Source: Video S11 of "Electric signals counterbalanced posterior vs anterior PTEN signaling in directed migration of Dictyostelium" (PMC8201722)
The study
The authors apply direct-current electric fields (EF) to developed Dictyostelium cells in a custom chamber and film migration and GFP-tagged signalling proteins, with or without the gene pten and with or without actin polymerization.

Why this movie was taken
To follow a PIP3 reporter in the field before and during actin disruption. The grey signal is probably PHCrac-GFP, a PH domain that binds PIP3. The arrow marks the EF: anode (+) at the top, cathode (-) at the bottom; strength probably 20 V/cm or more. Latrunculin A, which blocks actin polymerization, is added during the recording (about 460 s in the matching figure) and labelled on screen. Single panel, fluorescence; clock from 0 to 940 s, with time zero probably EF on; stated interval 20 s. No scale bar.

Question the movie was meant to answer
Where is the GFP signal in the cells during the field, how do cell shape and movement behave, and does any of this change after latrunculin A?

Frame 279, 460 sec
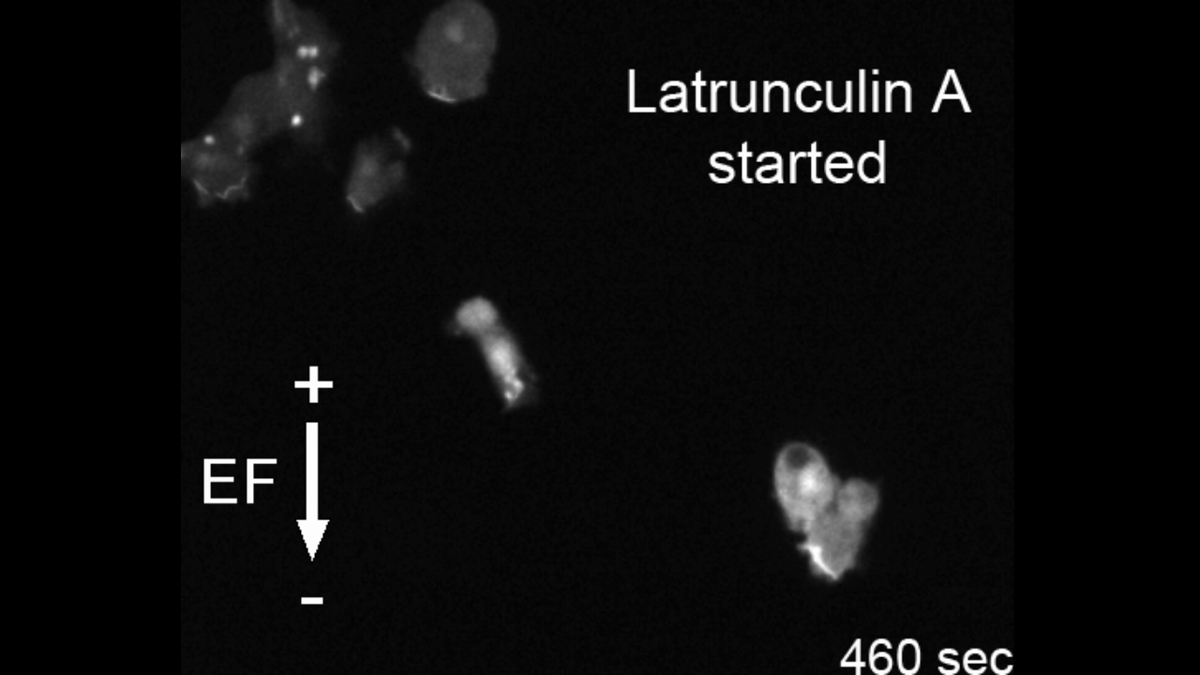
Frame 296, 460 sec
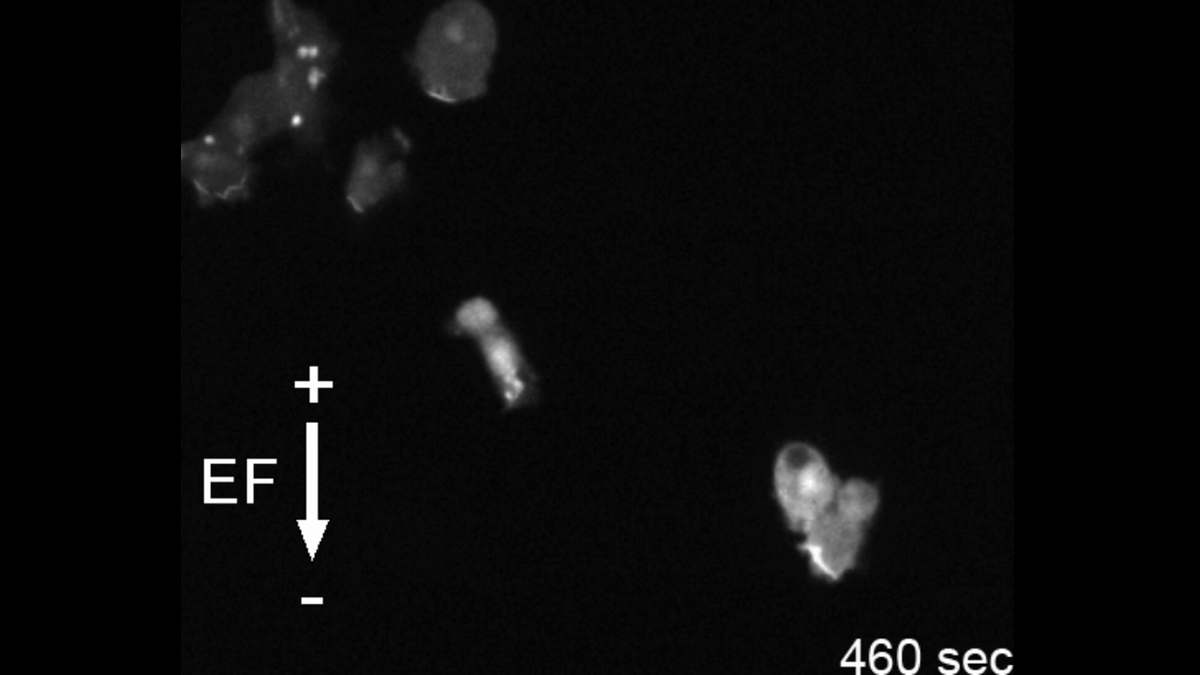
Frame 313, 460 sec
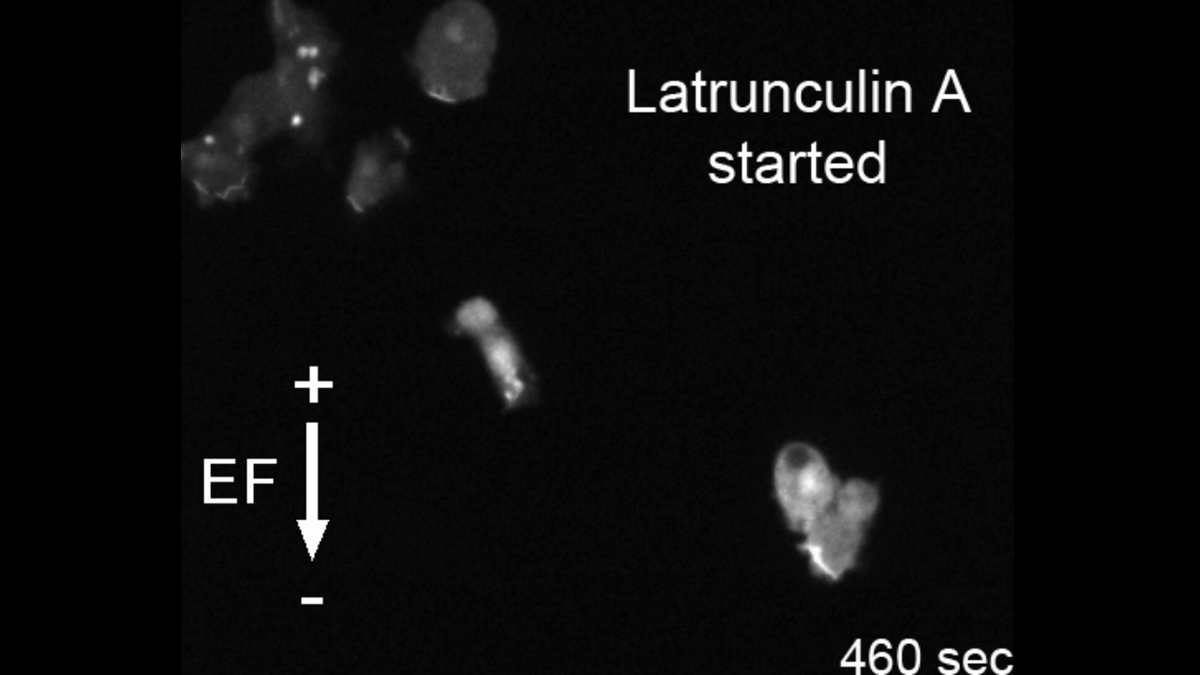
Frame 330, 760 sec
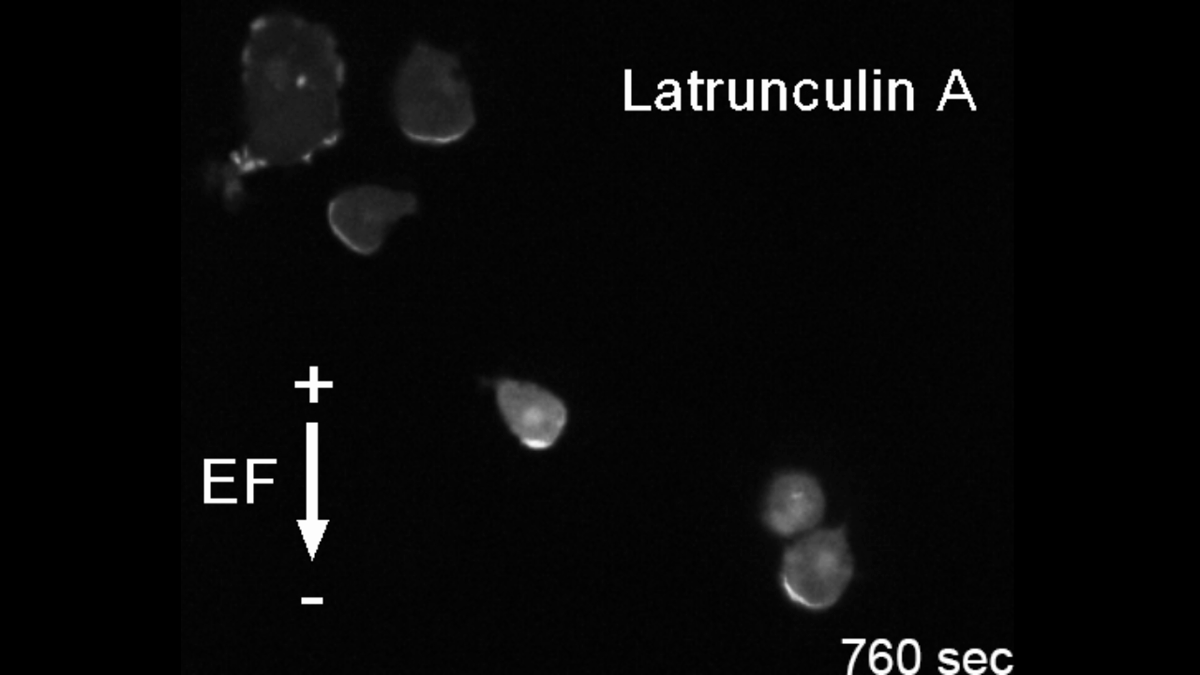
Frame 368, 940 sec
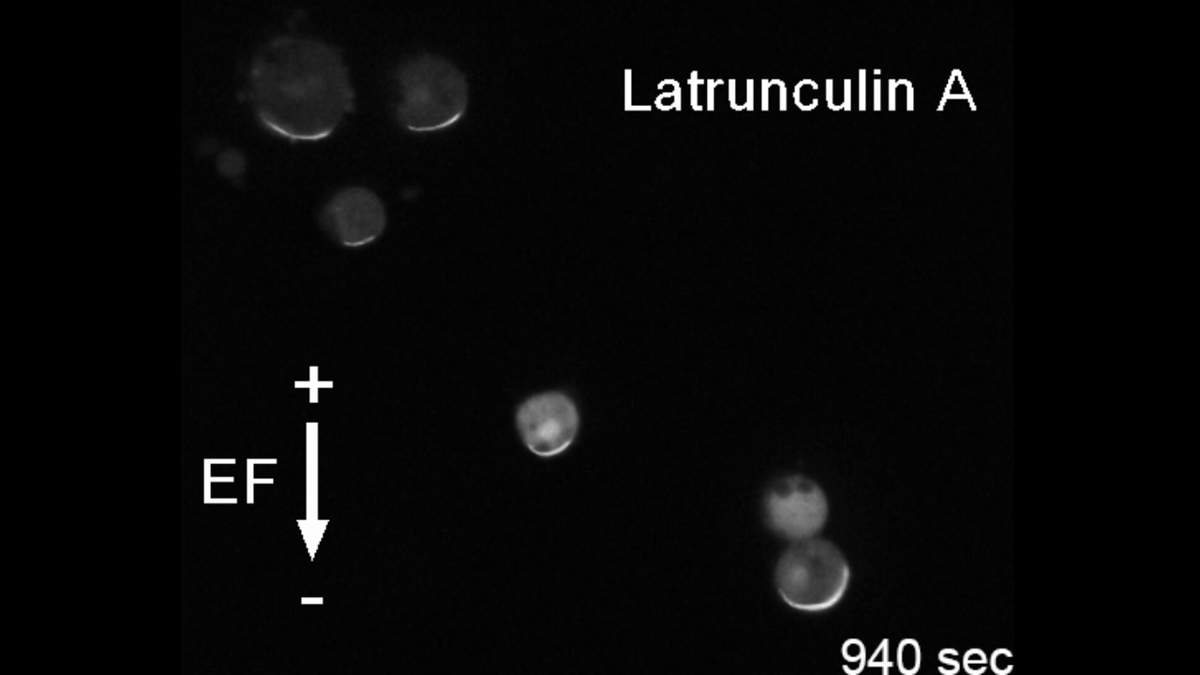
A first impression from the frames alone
Cathodal PIP3 crescents keep renewing without visible protrusion. Seen: smooth rounded cells barely move at 760-940 s, yet crescents widen, shrink and shift while staying mostly cathodal. Known: PIP3 excitability can persist in latrunculin. Inference: the field may bias a self-organizing PI3K/PTEN system upstream of actin protrusion. The added interest is that crescents return to the cathodal side after excursions, as if toward a preferred position. Residual actin and polarity memory are not excluded.

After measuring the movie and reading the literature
PIP3 patch fluctuates but stays cathode-facing in latrunculin
In five of six amoebae rounding up in an actin-blocking drug, the signalling-lipid patch kept facing the cathode in all 50 cell-time points while its strength, width and position fluctuated; the paper reports that the patch persists, and whether the field actively pulls it back after it strays is not established.

The tests that would show a continuing field effect, switching the field off, reversing it or applying it after the drug, are not in these files, and this movie has no F-actin marker. What follows is therefore description plus inference.

Dictyostelium cells in an electric field gather the lipid PIP3, reported by PHCrac-GFP, on the side facing the cathode. The paper states that this survives latrunculin A, in text, Fig 5c,f and Fig S1. The first reader added that the patch keeps changing and returns to the cathodal side after excursions.

The first half holds. Over ten time points (760-940 s) in five of six cells, 50 of 50 crescent centres lay within 60 degrees of the cathode, while peak strength varied two- to threefold in four cells and widths ran from 20 to 200 degrees. Strength and width still varied after 860 s. Cells varied independently, so focus or display flicker is a poor explanation. The sixth cell had no cathodal crescent and once showed an anodal arc.

The second half is much weaker. Eight excursions of 30 degrees or more occurred in five cells; seven were followed by a near-cathodal position, but six lasted one time point only. Two were sustained, in the broad and angular cells, and both returned by 860 s. In the broad cell the cathodal pole had fallen to cytoplasmic level at 840 s. Pooled movement differs from a random walk and marginally from jitter (p 0.018-0.045), but the latter is lost when either of two cells is dropped. After 860 s, when the paper says actin loss is complete, position is indistinguishable from jitter about a fixed site (p = 0.67). So return to a preferred position is suggested only while actin is disappearing, when several cells still have tails or spots.

An actin-independent Ras/PI3K/PTEN system biased toward the cathode is the likeliest cause of persistence. PTEN-GFP in latrunculin shows no cathodal crescent (three of three cells) and is reported even (Fig 2j), so PTEN position does not explain the bias, although pten-null cells lose it (Fig S2). Memory of polarity built during 460 s of field, and residual actin, remain open.

The behaviour is familiar: in latrunculin, PIP3 domains arise at random and become sustained facing cAMP, waves run with added caffeine, and fields steer PIP3 waves when actin is present. The nearest report is the source paper itself, which prints the best excursion in Fig S1 without comment. Left as new are the measured fluctuation and one exception, in one recording, not replicated: the file labelled S11 matches S12 at all five frames compared.

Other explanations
1. Polarity memory: cells had 460 s of field before the drug. FOR: crescents were already cathodal; after 860 s the position is simply fixed with jitter, as memory predicts. AGAINST: the broad patch left the pole for three time points and came back while the cell was near round. Not excluded, about 20-25%.
2. Residual actin holds or moves the front. FOR: tails and irregular rims to about 840 s; both sustained excursions lie there and later ones stay within 32 degrees. AGAINST: strong crescents persist at 860-940 s (peaks 2.1-6.3 in four cells). About 10% as full cause; likely contributes to early excursions.
3. Independent jitter about a fixed cathodal site (a rival to 'return', not to the bias). Before 860 s disfavoured, mainly by two cells; after 860 s it fits fully.
4. Chemical gradient or perfusion flow parallel to the field: not testable, about 5%.
5. Focus, display or electrophoretic GFP shift: disfavoured by independent cell behaviour, thin rim arc and no cathodal arc in PTEN cells; under 3%.
6. Sixth cell: neighbour contact on its cathodal side or blurred focus might explain its failure (its sharpness tracks its peak, r 0.70, driven by the 780 s arc); untested, so it counts as an exception.

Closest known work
Nearest: PMC8201722 (source, opened): the same recording and the main claim, cathodal PHCrac persists in latrunculin. What is left is only the measured fluctuation and the one-in-six exception. 
PMC10933043 (review, opened by passages): in latrunculin PIP3 domains arise transiently at random times and positions and become continuous facing cAMP; same kind of behaviour, chemical cue. 
PMC6432713 (opened by passages): Ras/PIP3 waves in latrunculin plus caffeine; no electric field. 
PMC8479871 (opened by passages): PIP3 waves and recurring spots in latrunculin plus caffeine, pinned by membrane curvature; no field. 
PMC8942472 (opened by passages): a 20 V/cm field biases PIP3 and F-actin waves in giant cells and reversal reorients waves; actin intact. 
PMC6679393 (opened by passages): RasG and electrotactic direction; no latrunculin passage returned.

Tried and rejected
Active return after 860 s: not supported; matches time-shuffled jitter (p = 0.67; 0.54-0.72 across thresholds). An earlier test against a random walk alone (p = 0.006-0.011) was misleading, because jitter passes it too. 
Single-cell return: 1 of 5 cells significant. 
Focus or display flicker: no common modulation, no positive link with sharpness in five cells. 
Shared rotation of crescents: mean between-cell angle correlation 0.22 with 10 points, weak. 
Periodicity or travelling waves: not resolvable with 10 points at 20 s. 
Replication in the file labelled S11: it holds the S12 movie. 
Positive check: the measure detects the anodal arc of the sixth cell at 780 s and reads low in PTEN cells.

